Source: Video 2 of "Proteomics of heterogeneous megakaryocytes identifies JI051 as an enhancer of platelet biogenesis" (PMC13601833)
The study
The authors work with imMKCL, an immortalized megakaryocyte cell line made from human iPS cells. The cells proliferate while doxycycline keeps three transgenes (c-MYC, BMI1, BCL-XL) on. When doxycycline is withdrawn (DOX-OFF), they stop proliferating and mature over about 6 days, a process that ends in release of platelet-like particles. Individual cells differ in size and in output. The authors test JI051, a small molecule reported to bind prohibitin 2 (PHB2), as a culture additive.

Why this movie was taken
To follow the morphology of living cells after 10 μM JI051 was added on Day 3 of DOX-OFF (about 65 h after culture start). A separate video shows DMSO-treated cells. Single panel, label-free transmitted-light greyscale with no fluorescent marker; IncuCyte S3, ×20 objective, static 24-well plate, 37°C. One image per hour; the printed clock runs from 0 h (JI051 addition) to 72 h. Scale bar 100 μm.

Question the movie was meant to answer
What happens to the size, shape and surface of the cells after JI051 is added, and when?

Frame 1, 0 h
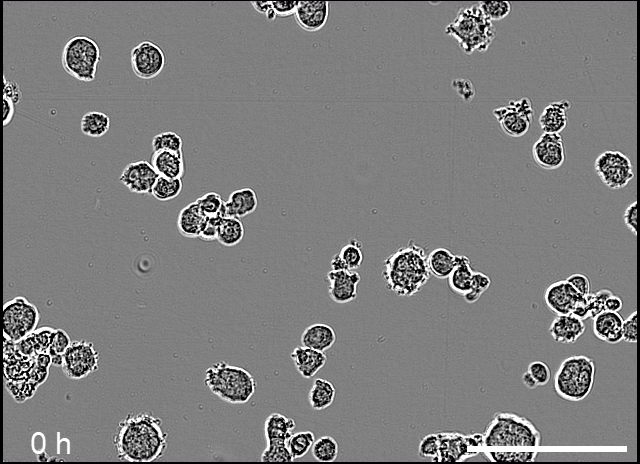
These are human iPS-derived megakaryocytes about 65 hours after doxycycline withdrawal. With c-MYC, BMI1 and BCL-XL switched off, the cells leave the cell cycle that kept them expanding and also lose the survival support of BCL-XL. In megakaryocytes generally, maturation means endomitosis, cytoplasmic growth and the building of an internal demarcation membrane system. That membrane reserve is later spent on microtubule-driven proplatelets, or on fragmentation of the cell, to release platelets.

JI051 has just been added. Its reported target, PHB2, is a scaffold of the inner mitochondrial membrane with proposed roles elsewhere in the cell, so the drug could alter maturation, survival or both; shape alone will not identify the route.

At this starting point the population is already mixed. Rounded cells range from roughly 15 to 35 μm across, which fits uneven maturation, although ploidy cannot be read here. Some have smooth, refractile edges and look intact, while others carry a fringe of short knobs and spikes, probably surface blebs or membrane protrusions. Several cells adhere in small clusters, with granular fragments among them that could be platelet-like particles or remains of dying cells. No long, beaded proplatelets are evident. This heterogeneity predates any drug effect, so it is the baseline for judging later change.

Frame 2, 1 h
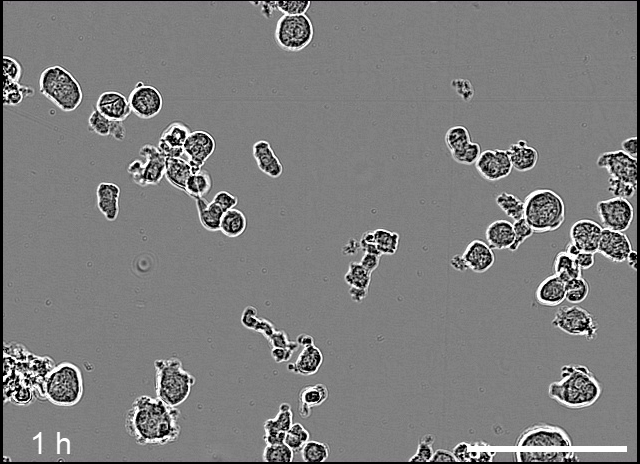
The megakaryocytes show no clear size response in the first hour with JI051: rounded cells still span about the same range, and both intact and ragged cells remain. The loosely settled cells have shifted and regrouped so much that most cannot be matched to their earlier selves, so this is a population comparison.

The cell surface may be starting to differ. Fewer cells carry an all-round fringe of short knobs; more have smooth edges, or knobs and granular material gathered on one side. Cortical actomyosin can remodel blebs within minutes, so this could be real retraction or regrouping of protrusions, but exchange of cells or disturbance when the drug was added could explain it equally well.

One cell in a cluster tapers toward its neighbour, and a knobby chain roughly 35 μm long lies near another cell. The chain could be proplatelet-like or simply fragments stuck together; without seeing it extend or release particles, I would not call it platelet production.

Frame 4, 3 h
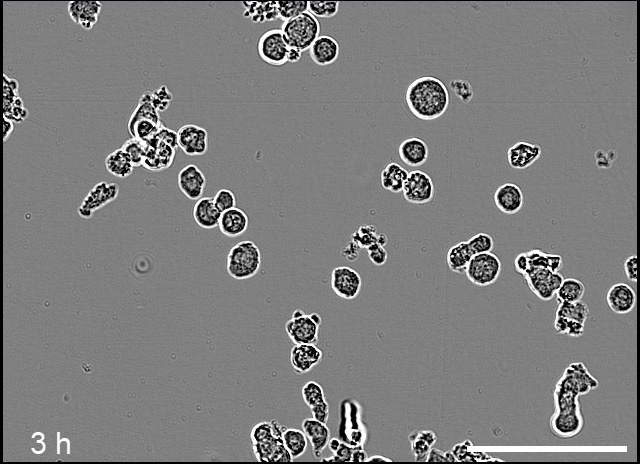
The megakaryocytes still show no clear shift in size by 3 h, but more of them are now compact with smooth edges, and wide all-round fringes have become scarce. This continues the trend suspected at 1 h. Cortical actomyosin pulling protrusions back in would explain it, although cells are still drifting through the field, so turnover contributes.

One trio can be followed because it stayed in place. Its member that tapered toward the neighbouring cluster has lost the taper and rounded up, with no particles seen leaving it. That favours a retracting adhesion or tether over a proplatelet. The knobby chain was not seen to extend either.

Several cells now have coarse, dark-and-bright speckled interiors and angular or knobby outlines. This could be early vacuolation or cytoplasmic condensation, perhaps from mitochondrial or survival stress, but focus also alters this texture. One cell or joined pair, about 45 μm long, has a smooth bulb at one end and knobs at the other, so the response is not uniform.

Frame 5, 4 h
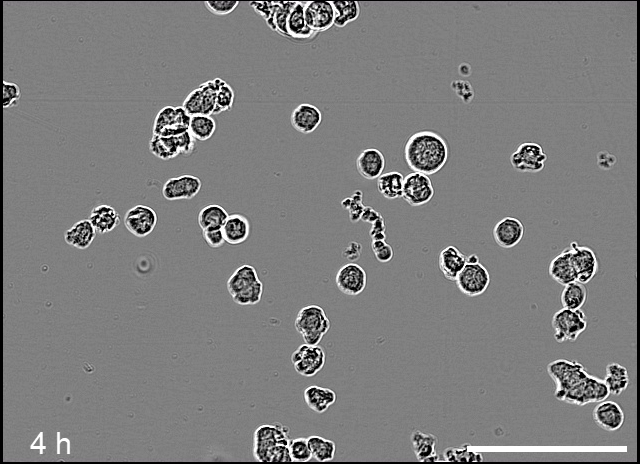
The megakaryocytes are still remodelling their surfaces without a shared size change. The largest smooth cell keeps its diameter of about 26 μm. Knobs come and go in both directions: an isolated angular cell now bears several rounded lobes, while a cell in a vertical pair has lost most of its discrete knobs and tapers toward its partner. This suggests reversible, actomyosin-driven blebbing, and it weakens my earlier reading of a steady trend toward smooth edges.

The most distinctive change is in a knobby clump near the middle, which has opened from about 25 μm across into a beaded chain roughly 45 μm long, ending in a smooth bulb. Microtubule sliding can lengthen proplatelets this far within an hour, so this is a better proplatelet candidate than before. However, an aggregate of fragments could simply have unfolded; no large parent cell is attached and no release is visible. With 4 h elapsed, none of this can be assigned to JI051.

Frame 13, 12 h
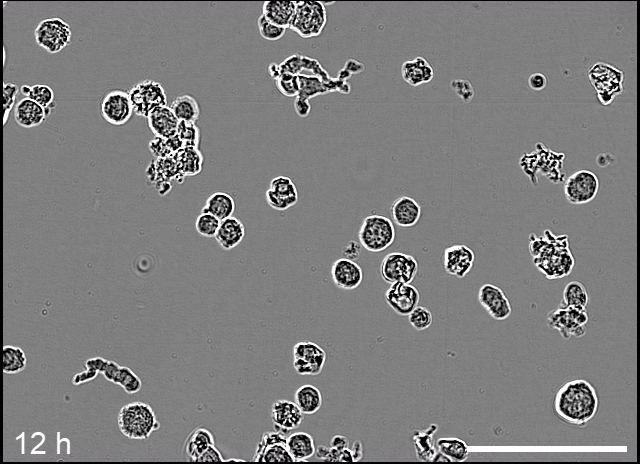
The megakaryocytes are splitting into two behaviours: most stay round, while a minority deform or break up. One isolated cell that stayed in place carries break-up best. It was compact and lobed at 4 h, grew more ragged, and by 12 h is an open mass of granules and knobs nearly 30 μm across. For this cell, blebbing has stopped looking reversible. Fragmentation into platelet-like particles or apoptotic break-up, helped by the loss of BCL-XL, would look alike here.

Other cells stretch strongly and recover. A large cell at lower right, irregular at 4 h, is round by 7 h, drawn out to more than 60 μm at 8 h, and then shortens from about 44 × 21 μm at 10 h to 29 × 28 μm at 12 h. Its estimated volume changes by less than 10% over those last two hours, so cortex and microtubules are reshaping it without growth. Exchange with another cell at 7–10 h is possible. A small cell nearby stretches to just over 30 μm at 9–10 h and shortens again. A sausage-like form about 45 μm long bends and constricts, and a branched one with knobbed arms, nearly 60 μm across, is in the field by 12 h, though it was not seen forming. No release is visible.

The beaded chain I favoured at 4 h compacted within an hour, so that proplatelet reading weakens. The settled trio remains intact, so JI051 has produced no uniform response.

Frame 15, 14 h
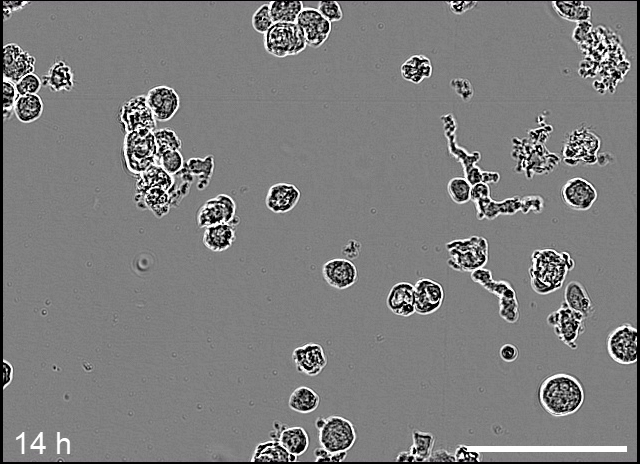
The megakaryocytes that deform are now doing so along two distinct routes. In one, a smooth oval cell about 23 μm long has probably become a constricted, sausage-like body about 40 μm long. It kept its place and showed an intermediate stretched form. A cell at this spot had already stretched to just over 30 μm at 9–10 h and shortened again, so this is probably one cell elongating repeatedly, driven by microtubules or cortical contraction. A branched body now spans about 80 μm with beaded arms. It may be the branched form from 12 h, drifted and unfolded, and it is the strongest proplatelet candidate so far, though still without visible release.

In the other route, the ragged cell followed earlier has loosened into separated granules spread over about 40 μm. This supports irreversible break-up, but does not separate platelet-like shedding from death. A neighbouring cell smoothed its knobs, then regained some, so reversible blebbing continues.

The settled trio now shows only two clear bodies; stacking, fusion or loss are all possible. The large cell at lower right, stretched at 10 h, stays round at about 27–28 μm, so there is still no shared size response.

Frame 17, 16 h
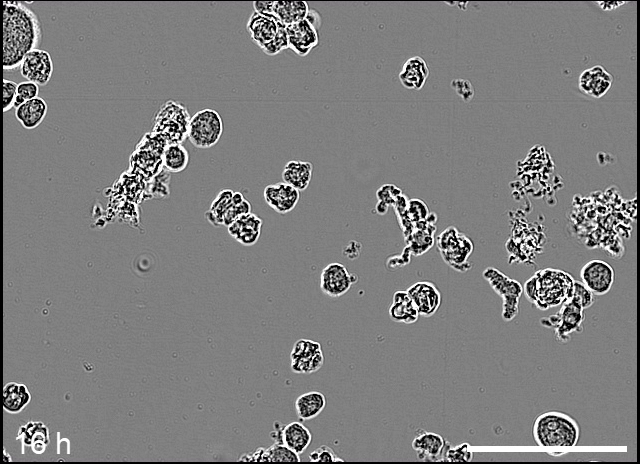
The megakaryocytes are losing cell boundaries in one subset while others keep elongating and retracting. The branched body first drew one arm into a thin, rope-like strand at 15 h, then by 16 h compacted into a knobby mass with short arms, about 60 μm across. Proplatelets are known to extend and retract, but passive folding fits too, so it remains only a candidate, with no release seen. The sausage-like body bent, lost its constrictions and thickened, so those narrowings had not become cuts.

Break-up is spreading. A granular but bounded cell beside a smooth one has probably become a frayed mass. The large left-hand cluster is harder to read: its far end is loose granules, but the granular row above it may be bounded cells stacked in a line, since separate outlines were visible there at 15 h. Two smooth cells attached to it stay intact, suggesting cell-by-cell commitment. Shedding and death still look alike.

The large smooth cell remains about 27 μm wide. An even larger cell, at least 40 μm, drifted in, so it is not evidence of growth.

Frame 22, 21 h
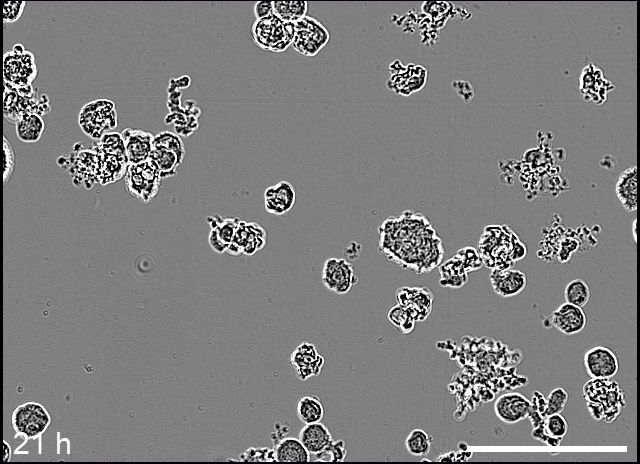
The megakaryocytes are still committing to break-up cell by cell, with granules spreading from some while others keep reshaping their surfaces. The two ragged masses at upper right have opened from dense granular bodies into loose granules around residual cores, each spread over about 40 μm. Loss of a continuous cell boundary seems irreversible there, but platelet-like shedding and death still look alike. Two isolated cells near the top turned from compact to knobby through back-and-forth changes, so they may still be blebbing.

A roughly 40 μm cell that drifted in from the upper right, probably the same one throughout, gained knobs, smoothed and regained them without fragmenting. Large size therefore does not force immediate break-up.

Elongated bodies bent and regrouped, and a frayed mass briefly trailed a beaded arm, but no release was traceable as they mixed and drifted.

In the left-hand cluster, rounded bounded cells are distinct beside a granular end, so only part of it has fragmented. Smooth cells persist elsewhere.

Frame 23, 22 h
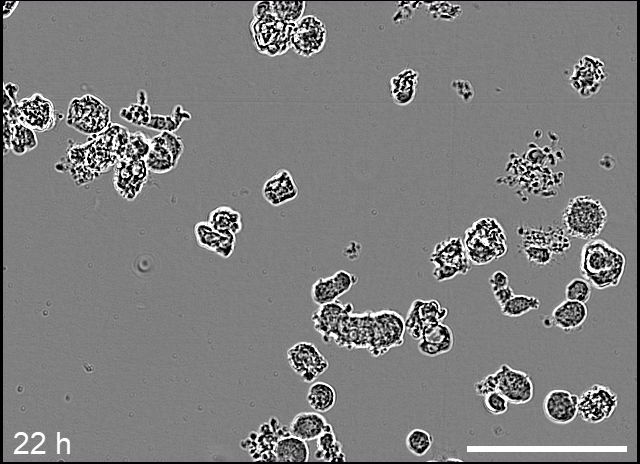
The megakaryocytes are still changing shape faster than they break up, and the largest one may now be deforming too. The roughly 40 μm knobby cell is gone from its place, and nearby lies a lobed body of similar texture, almost 60 μm long and about 25 μm thick. If they are the same cell, it kept a comparable footprint and was stretched or constricted by cortical and microtubule forces rather than growing. A row of adherent cells that drifted in would look similar.

Blebbing remains reversible in one of the two isolated upper cells, which drew in its knobs and compacted, while the other became knobby all round. The two broken-up cells at right stay irreversible: their granules remain around residual cores without dispersing widely.

A clustered cell now shows a clear, rounded interior about 10 μm across, possibly a vacuole, though overlapping cells could mimic it. The double frayed mass has vanished, probably by drift, so its fate is unknown. A smooth pair beside these remains intact.

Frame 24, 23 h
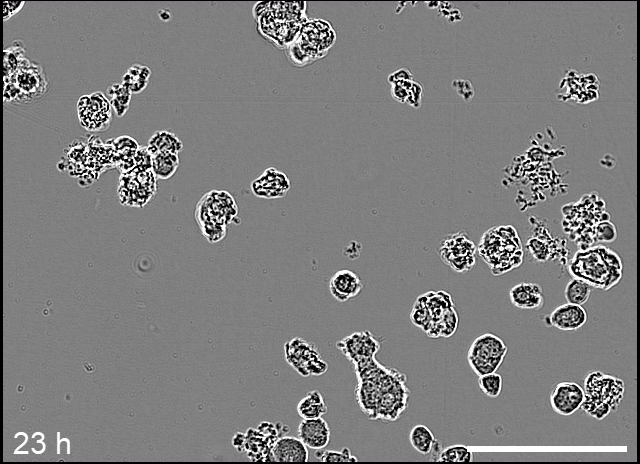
The megakaryocytes can still reverse elongation while one more cell moves toward break-up. The lobed body from 22 h keeps its length of almost 60 μm but has become bottle-shaped, with a bulb about 33 μm wide and a narrow neck leading to a smaller knobby end. Its smooth, continuous outline makes a single deforming cell more likely than a row of adherent cells, though a joined pair remains possible. Cortical contraction could be pushing cytoplasm into one end.

Beside the smooth pair, a short beaded chain has probably drawn up into an oval about 20 μm long, with no particles left behind, which favours retraction over shedding. A lobed pair has also become one compact mass, so the clear interior I called a possible vacuole was probably overlap or transient.

A round, finely fringed cell at right has turned into coarse knobs within the hour. Blebbing or early fragmentation both fit, because its granules have not dispersed. The two broken-up neighbours have not recovered.

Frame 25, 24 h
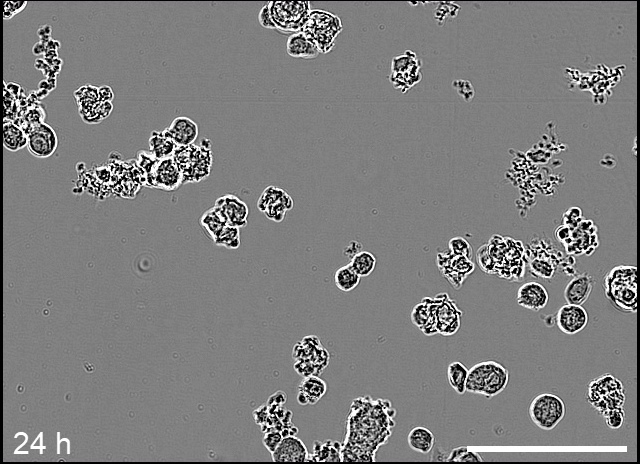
A small, round cell near the centre has probably pinched into two equal, smooth bodies pressed together beside an immobile scrap of debris. Each is about 0.8 times its diameter, as expected when one volume is shared between two. Cytokinesis would do this, and so would a cortical ring that constricts the cell and later relaxes; a drifting neighbour could mimic both. No divisions were detected in other imMKCL cultures imaged from day 3.5 of maturation (PMC12194186), so I favour a pinched single cell over continued proliferation.

Elsewhere the megakaryocytes keep reshaping their cortex. Two large granular cells have become lobed, and another has sharp corners and a rounded bulge about 13 μm wide; contraction or overlapping cells could explain these. A compact knobby cell at upper right has probably spread into a short-armed body nearly 40 μm wide, fitting either proplatelet-like extension or break-up.

Smooth cells stay intact: one has separated from its granular neighbour and remains round. The bottle-shaped cell is partly out of view, so its neck cannot be judged.

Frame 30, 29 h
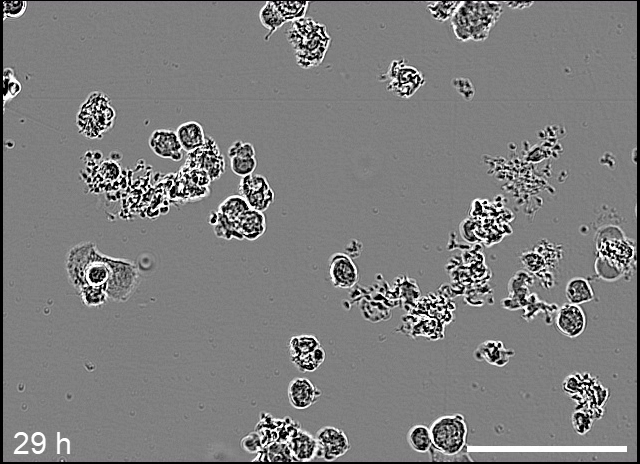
The megakaryocytes are breaking up faster, and some now look as if they are dying rather than making platelets. One compact body at right carries two smooth, clear bulges about 16 μm wide, not seen an hour earlier. Ballooning like this usually means that the cortex has detached and water is entering, as in lytic or secondary necrotic death. A pale, flattened cell about 45 μm wide, with a round core, fits a collapsed ghost or a spread adherent cell; its origin was not seen.

The finely fringed cell beside the smooth pair stayed compact until 26 h, became lobed by 27 h, then within the last hour opened into a branched body about 35 μm long. Proplatelet-like extension remains possible. The lobed pair nearby coarsened, then frayed, and a bounded cell in the left cluster dissolved into granules.

The two equal bodies near the centre became one oval cell at 26 h, two lobes at 27 h and a single cell again from 28 h. Repeated pinching and relaxation of one cell therefore explains them better than division. Furrow regression, as in endomitosis, or simple cortical contraction would fit. Several smooth cells persist.

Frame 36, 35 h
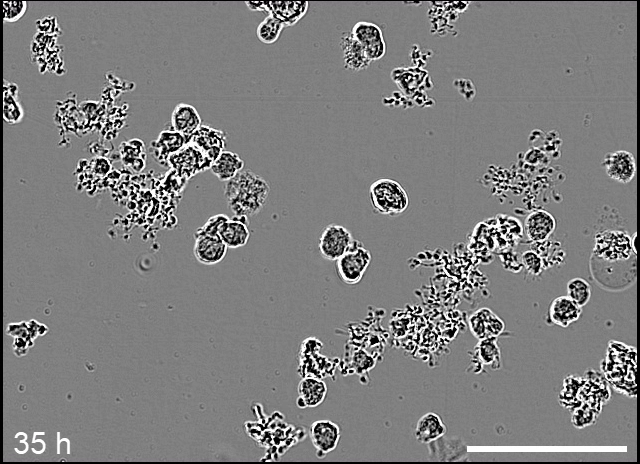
The megakaryocytes are continuing to break up cell by cell, with lytic death still the likely fate of one. The ballooned cell at right now has one clear bulge nearly 30 μm wide. It expanded mainly in the first hour and then persisted, as expected if water enters beneath a detached membrane. A clustered cell, still refractile at 33 h, turns pale and fringed at 34 h and is now a thin granular disc about 25 μm across. It may be flattening onto the substrate, although swelling after membrane failure would look similar. A bounded cell at upper left began loosening around 32 h and now spreads granules over about 45 μm. Neighbouring ragged masses have merged into a granule field.

Other cells recover their shape. The branched body probably retracted into a rounded cell by 31 h, which weakens its proplatelet reading. A dumbbell about 38 μm long rounded into a smooth oval within an hour and stayed intact; furrow regression or simple recoil fits.

The pale flattened cell of 29 h was replaced within an hour by a large round cell that drifted away. Rounding and detachment of a spread, living cell is therefore likelier than a collapsed ghost, although exchange remains possible.

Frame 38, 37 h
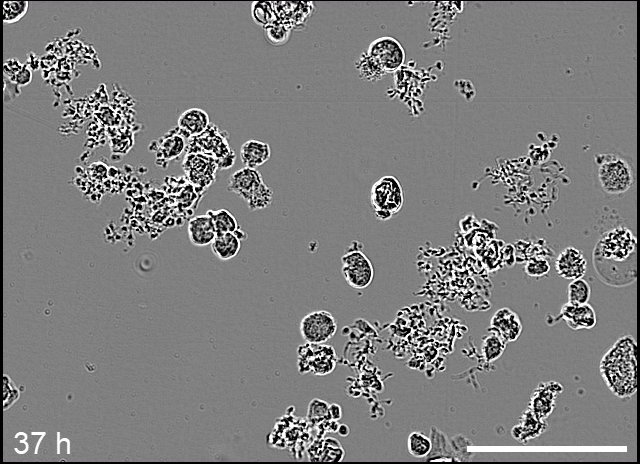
The megakaryocytes are still breaking up, but several now send out thin processes as well, which looks more proplatelet-like than simple crumbling. In the granule field at upper right, fragments now form threads, some with swollen tips. The lower member of a pair sprouted arms by 36 h, and by 37 h has a compact body with a faint branched strand beyond it. A cell in the far-right pair, smooth until 36 h, now bears a short stalk with a bulb. Microtubule-driven extension would fit, but dying cells also make beaded protrusions, retraction fibres would explain the strand, and no release was caught.

Surface loss continues elsewhere: a smooth cell beside the broken-up masses has probably turned knobby all over. Yet the lobed cell at the top bent, then rounded to about 22 μm, so cortical recovery persists. The balloon remains.

The pale granular disc narrowed into a lobed body instead of fading, which favours a spread, living cell over a leaky one.

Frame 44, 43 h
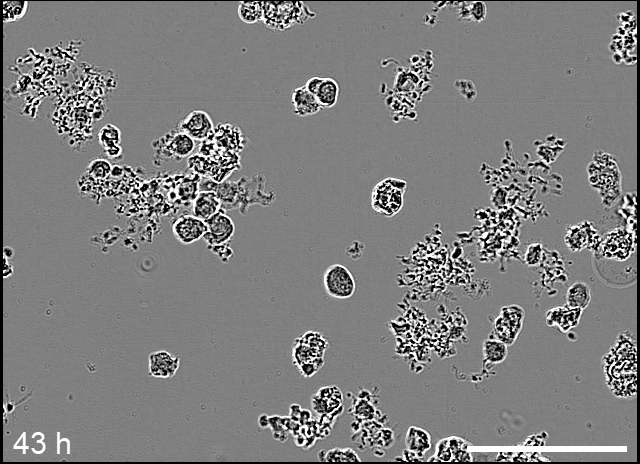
The megakaryocytes are still breaking up one by one, and size no longer seems to protect them: the largest cell at the right edge, smooth-edged until about 40 h, is now granular with a knobby margin, at a similar length of nearly 40 μm. Most DMSO-treated cells in the companion movie still have continuous outlines at this clock, so break-up is further advanced with JI051, at least in these single fields. Some DMSO cells also extend thin threads, longer than any here.

The pale granular disc beside the left cluster instead flattens over several hours into a thin, ragged sheet about 35 μm long. Its changing edge fits adhesion and spreading, although a collapsing, leaky cell could look similar.

One oval cell becomes smooth by 41 h, but it released nothing: it only moved off a small debris clump that has stayed at this spot since the first hours, and whose edge had looked like knobs on the cell.

The far-right stalk had gone by 38 h, which weakens its proplatelet reading. The branched strand nearby is now beaded beside a compact cell, so fragmentation of a process is possible. At the top, a smooth cell became lobed, then two rounded bodies appeared; division or overlap both fit.

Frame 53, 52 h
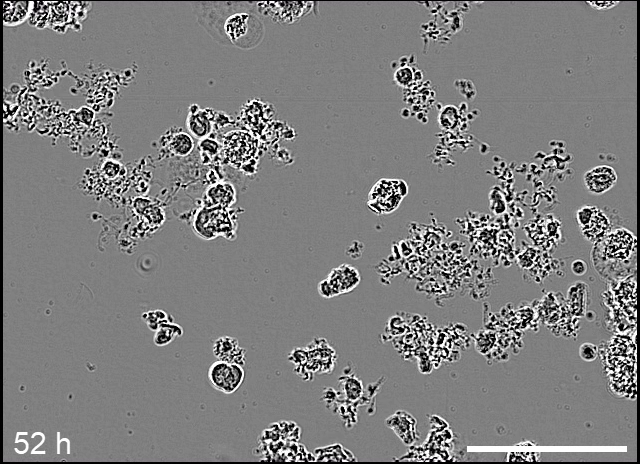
The megakaryocytes are still being lost individually, through both fragmentation and probable lysis. The compact pair at right carrying the beaded strand stays bounded until about 46 h. The strand then shortens to a stub at 47 h, and the pair becomes part of a row of granular masses by 48–49 h. Retraction or loss of the strand fits better than a completed proplatelet, and shedding and death remain unseparated. At the top edge, a clear balloon appears by 46 h and is now about 25 μm across, around a condensed granular cell about 15 μm wide; it resembles the right-hand balloon, which persists. Water entry after membrane failure is likely.

Other cells resist: a smooth cell probably drifts down with its granular partner for the whole interval without fraying, and the central cell repeatedly pushes out and withdraws a bulb. The flattened sheet beside the left cluster shrinks to a branched remnant by 46–47 h and fades, while a second thin sheet appears between the clustered cells. Retraction, lysis or a shift beneath its neighbours would fit.

The oval cell turns lobed from 44 h and by 52 h is drawn out with a bulb at one end, without losing its boundary.

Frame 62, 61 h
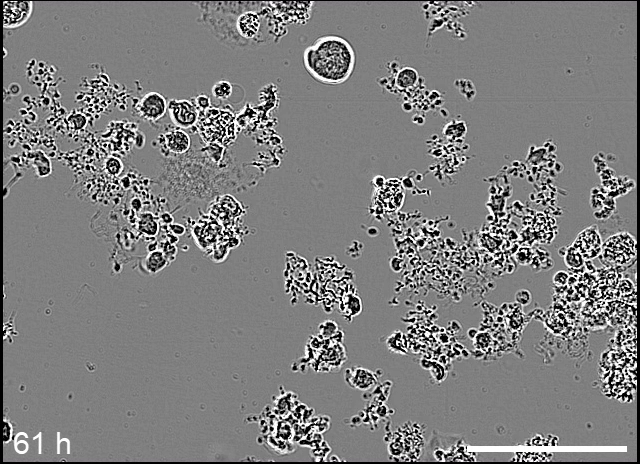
Most of the remaining bounded megakaryocytes in view are now fragmenting, each on its own schedule. The oval cell gives the clearest sequence: it pinches a round bulb about 13 μm wide at 53 h, draws back into one lobed body at 54 h, loses its smooth outline by 57–58 h, and by 61 h is a granule sheet almost 50 μm wide with one compact, dark body about 15 μm across at its edge. That body could be the nucleus with little cytoplasm, as after platelet shedding, or the condensed core of a dying cell. At right, a rounded cell about 20 μm across became lobed at 55 h, then by 58 h branched into knobby arms that persist. Proplatelet-like extension or apoptotic break-up would fit.

Both large balloons lose their clear outlines, probably by rupture or collapse, though neighbours now cover part of the right one. A smaller clear balloon, about 13 μm wide, now sits beside a condensed cell above the left cluster.

The central cell still pushes out knobs and carries a short beaded strand. A flattened body lay against it at 58 h, but separate bodies float nearby at other times, so release remains unproven.

A smooth cell about 31 μm wide drifts in, so some large cells remain intact. The thin speckled sheet beside the left cluster has widened, which favours a spread cell over a remnant.

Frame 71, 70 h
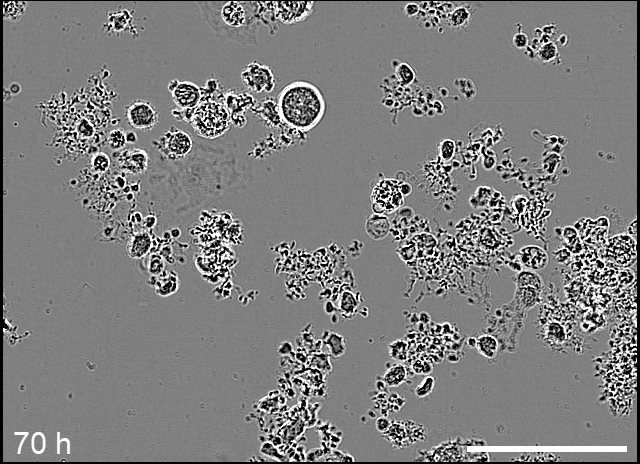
The megakaryocytes are nearing the end of their break-up, yet a few remain bounded. The lobed clump below the left cluster holds thick, continuous edges until 64 h, becomes granular and frayed by 66–67 h, and has loosened into two ragged masses by 70 h. Shedding and death still look alike, since no particle release can be followed.

Others resist: the 31 μm smooth cell settles against a granule strand from 64 h without fraying, and the large granular cell nearby rounds up to about 25 μm instead of dispersing. A smaller smooth neighbour gains a fine, spiky fringe, perhaps early blebbing.

The thin sheet persists, about 60 μm wide, with a faint nucleus-like centre, so a spread adherent cell now seems likelier than lysis. At right, a pale rounded body with a trailing sheet appears by 66 h, and another about 15 μm wide by 68 h; spreading or membrane failure could explain them. In the DMSO movie at this clock, several cells carry thin threads longer than 60 μm and more round cells remain bounded, so the short, knobby fragmentation here probably reflects JI051 at least partly.

